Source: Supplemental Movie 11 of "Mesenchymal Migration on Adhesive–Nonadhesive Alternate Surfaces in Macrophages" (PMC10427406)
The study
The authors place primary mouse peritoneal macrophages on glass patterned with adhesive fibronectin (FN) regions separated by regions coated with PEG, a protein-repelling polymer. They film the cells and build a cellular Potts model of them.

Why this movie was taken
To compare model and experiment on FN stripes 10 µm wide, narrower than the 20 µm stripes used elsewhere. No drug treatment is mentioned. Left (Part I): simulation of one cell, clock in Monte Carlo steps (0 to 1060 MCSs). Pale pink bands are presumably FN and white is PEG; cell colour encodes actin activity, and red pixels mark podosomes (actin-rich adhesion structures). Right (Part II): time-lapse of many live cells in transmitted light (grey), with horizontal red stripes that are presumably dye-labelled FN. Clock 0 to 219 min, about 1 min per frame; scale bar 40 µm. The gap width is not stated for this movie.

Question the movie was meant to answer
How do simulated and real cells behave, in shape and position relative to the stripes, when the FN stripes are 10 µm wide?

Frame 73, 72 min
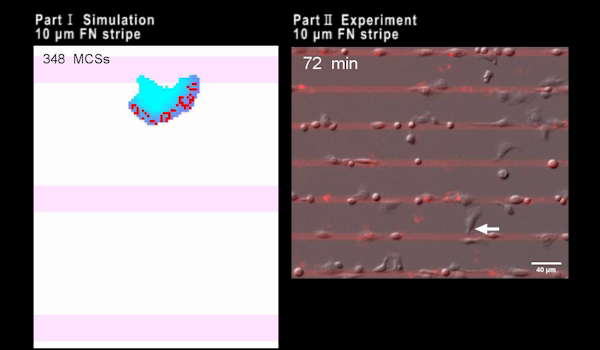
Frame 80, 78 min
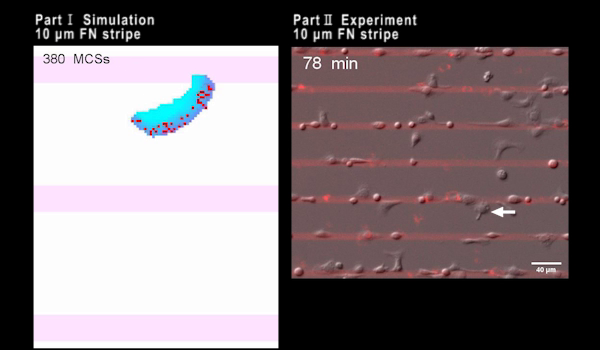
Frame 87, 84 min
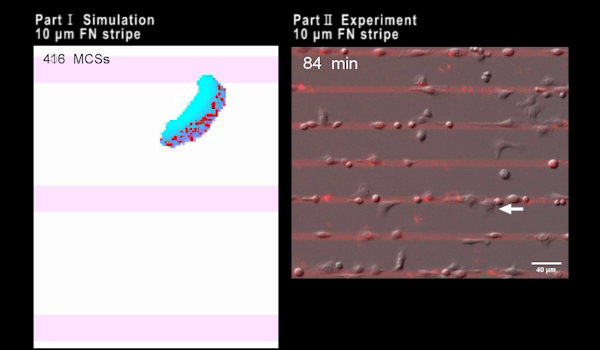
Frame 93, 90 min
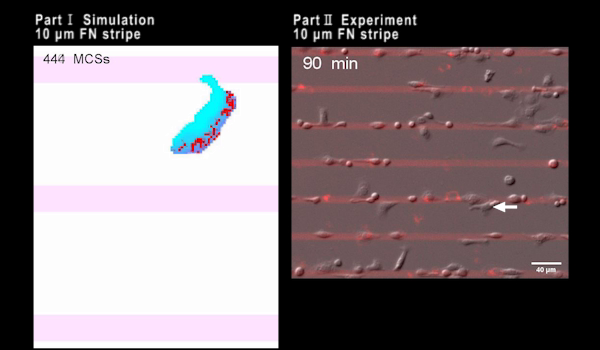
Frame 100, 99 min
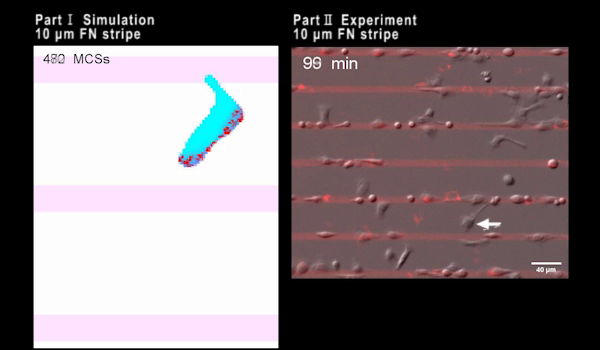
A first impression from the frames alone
One macrophage shuttles repeatedly in the same gap instead of diffusing through the array. Seen: the arrowed cell nears the fifth stripe by 84 min, is at the sixth by 114, back at the fifth by 138, lingers there, and is probably at the sixth again by 213 min. It follows stripe edges for only short runs. Known from other work: cells on paired adhesive islands can hop back and forth with reproducible dynamics. Inference: a stripe may hold the rear while the free PEG side restarts the front, so contact with each stripe would favour reversal. The simulated cell went straight through the middle stripe, so it did not show this behaviour there. The arrow selects this cell, so it may not be typical.

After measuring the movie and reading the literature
One macrophage crosses the same gap repeatedly
One arrowed macrophage (1 of about 10 crossing cells, and the only one with more than one crossing in the authors' chart) went back across the same protein-repelling gap after 3 of 3 stripe contacts, but one hand-picked cell cannot show whether contact with a stripe makes cells turn back.

The test this finding needs, how often cells go back rather than on, could not be run. What follows concerns one cell.

Macrophages here sit on 10 µm fibronectin stripes and sometimes crawl across 40 µm of PEG. The arrowed cell does shuttle in one gap. Followed through images 3 min apart, it leaves stripe 5 at about 30 min, rounds up briefly, and reaches stripe 6 at about 54 min, stripe 5 at 84, stripe 6 at 111 and stripe 5 at 138 min. It stays there almost an hour with sorties into the same gap, leaves at 195 min, rounds up, and only touches stripe 6 as the movie ends. It returned after 3 of 3 completed contacts. At contact it overlaps the stripe; my earlier measurement, which kept it in the gap, was clipped.

Whether contact favours reversal cannot be told. In the authors' chart (Fig S7C) about ten of 60 cells cross and only one does so more than once; it fits the arrowed cell. There is thus one selected cell and no comparison. The odds depend on the null. If the cell forgets its direction at each stripe, 3 of 3 has probability 0.125. For a walker with 1 to 10 min of persistence it is 0.17 to 0.10, but for 30 or 60 min it is 0.039 or 0.015. This cell keeps its course through transits of about 27 min, so persistence straight through the stripes is unlikely for it. A reset suffices, and an active preference for return is not required.

Two other causes remain untested. The tail is visibly held on the stripe just left at 96-99 and 125-127 min, but that is the ordinary crossing posture. Resident cells lie at or near each contact, but they do so along almost the whole of both stripes, so collisions are neither shown nor excluded. On islands, another macrophage visited five different sites (Fig 1A).

The contrast with the model is weaker than stated. The simulated cell in this movie also returns once, at the upper stripe, before continuing past the middle one, and a cell in Movie S10 part III returns. The first of these may be forced by the edge of the field.

The nearest known result is quasi-periodic migration on short microlanes (PMC7153896), where cells turn at non-adhesive ends. What is new is only the direction of one cell's repeat crossings over PEG. Counts from many cells at low density, over several stripe widths, would decide.

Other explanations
1. Contact with FN favours reversal (about 20%). For: 3 of 3 returns; low probability for a persistent walker; tail held on the stripe just left at about 96-99 and 125-127 min; podosomes disassemble where a cell reaches FN (text). Against: 1 cell, selected; a tail is held in ordinary crossings too; another macrophage visited five islands (Fig 1A), although islands offer more directions.
2. Neighbours turn the cell back (about 15%). For: a resident cell lies at or close to every stripe contact, including the round cell ahead at 120 min. Uninformative: 94% of stripe 5 and 80% of stripe 6 lies within 13 µm of cell-like texture (inflated by debris). Not excluded.
3. Identity swap or passive drift (under 5%). The cell is followed singly at 3 min steps; the 36-45 and 200-210 min round phases could drift, but the three counted crossings are by a mostly spread cell, tailed at times.
A periodic oscillator is not separable from rival 1: three intervals, and regularity ends after 138 min.

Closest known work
PMC7153896 (opened, passages; nearest): MDA-MB-231 cells move quasi-periodically on short FN microlanes, depolarising and repolarising at non-adhesive ends, with a cellular Potts model. Same: back-and-forth with reversal at an adhesion boundary. Differs: those cells stay on FN and must turn; this macrophage crosses PEG and turns on reaching FN.
PMC10427406 (source, opened): same cell filmed and arrowed, crossings counted; direction not analysed.
PMC12392504 (opened, passages): hopping between two basins joined by an adhesive bridge; only two sites exist.
PMC11062138 (opened, passages): review of reversals on 1D lanes.
PMC7511357, PMC7357833: abstracts only.
Left as new: the direction of one cell's repeat crossings of a non-adhesive gap in an open stripe array.

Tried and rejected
Position-coded gap kymographs pick up parts of the arrowed cell's path but did not allow reliable identities for other cells, so I have no return rate of my own. Neighbour proximity as a collision test: uninformative. Wide-field panels of S1 and S9: too small. My first claim that the body stays on the gap side: withdrawn, an effect of the clipped centroid window. My first claim that 3 of 3 is simply what chance gives: narrowed, since it depends on persistence. The claim that the model lacks the behaviour: rejected, since the S11 simulated cell returns at the upper stripe (centroid y 169 to 71 to 197 px) and only then continues, and the S10 part III cell returns to the upper stripe; however the upper stripe in S11 lies close to the edge of the simulated field, so that return may be forced.

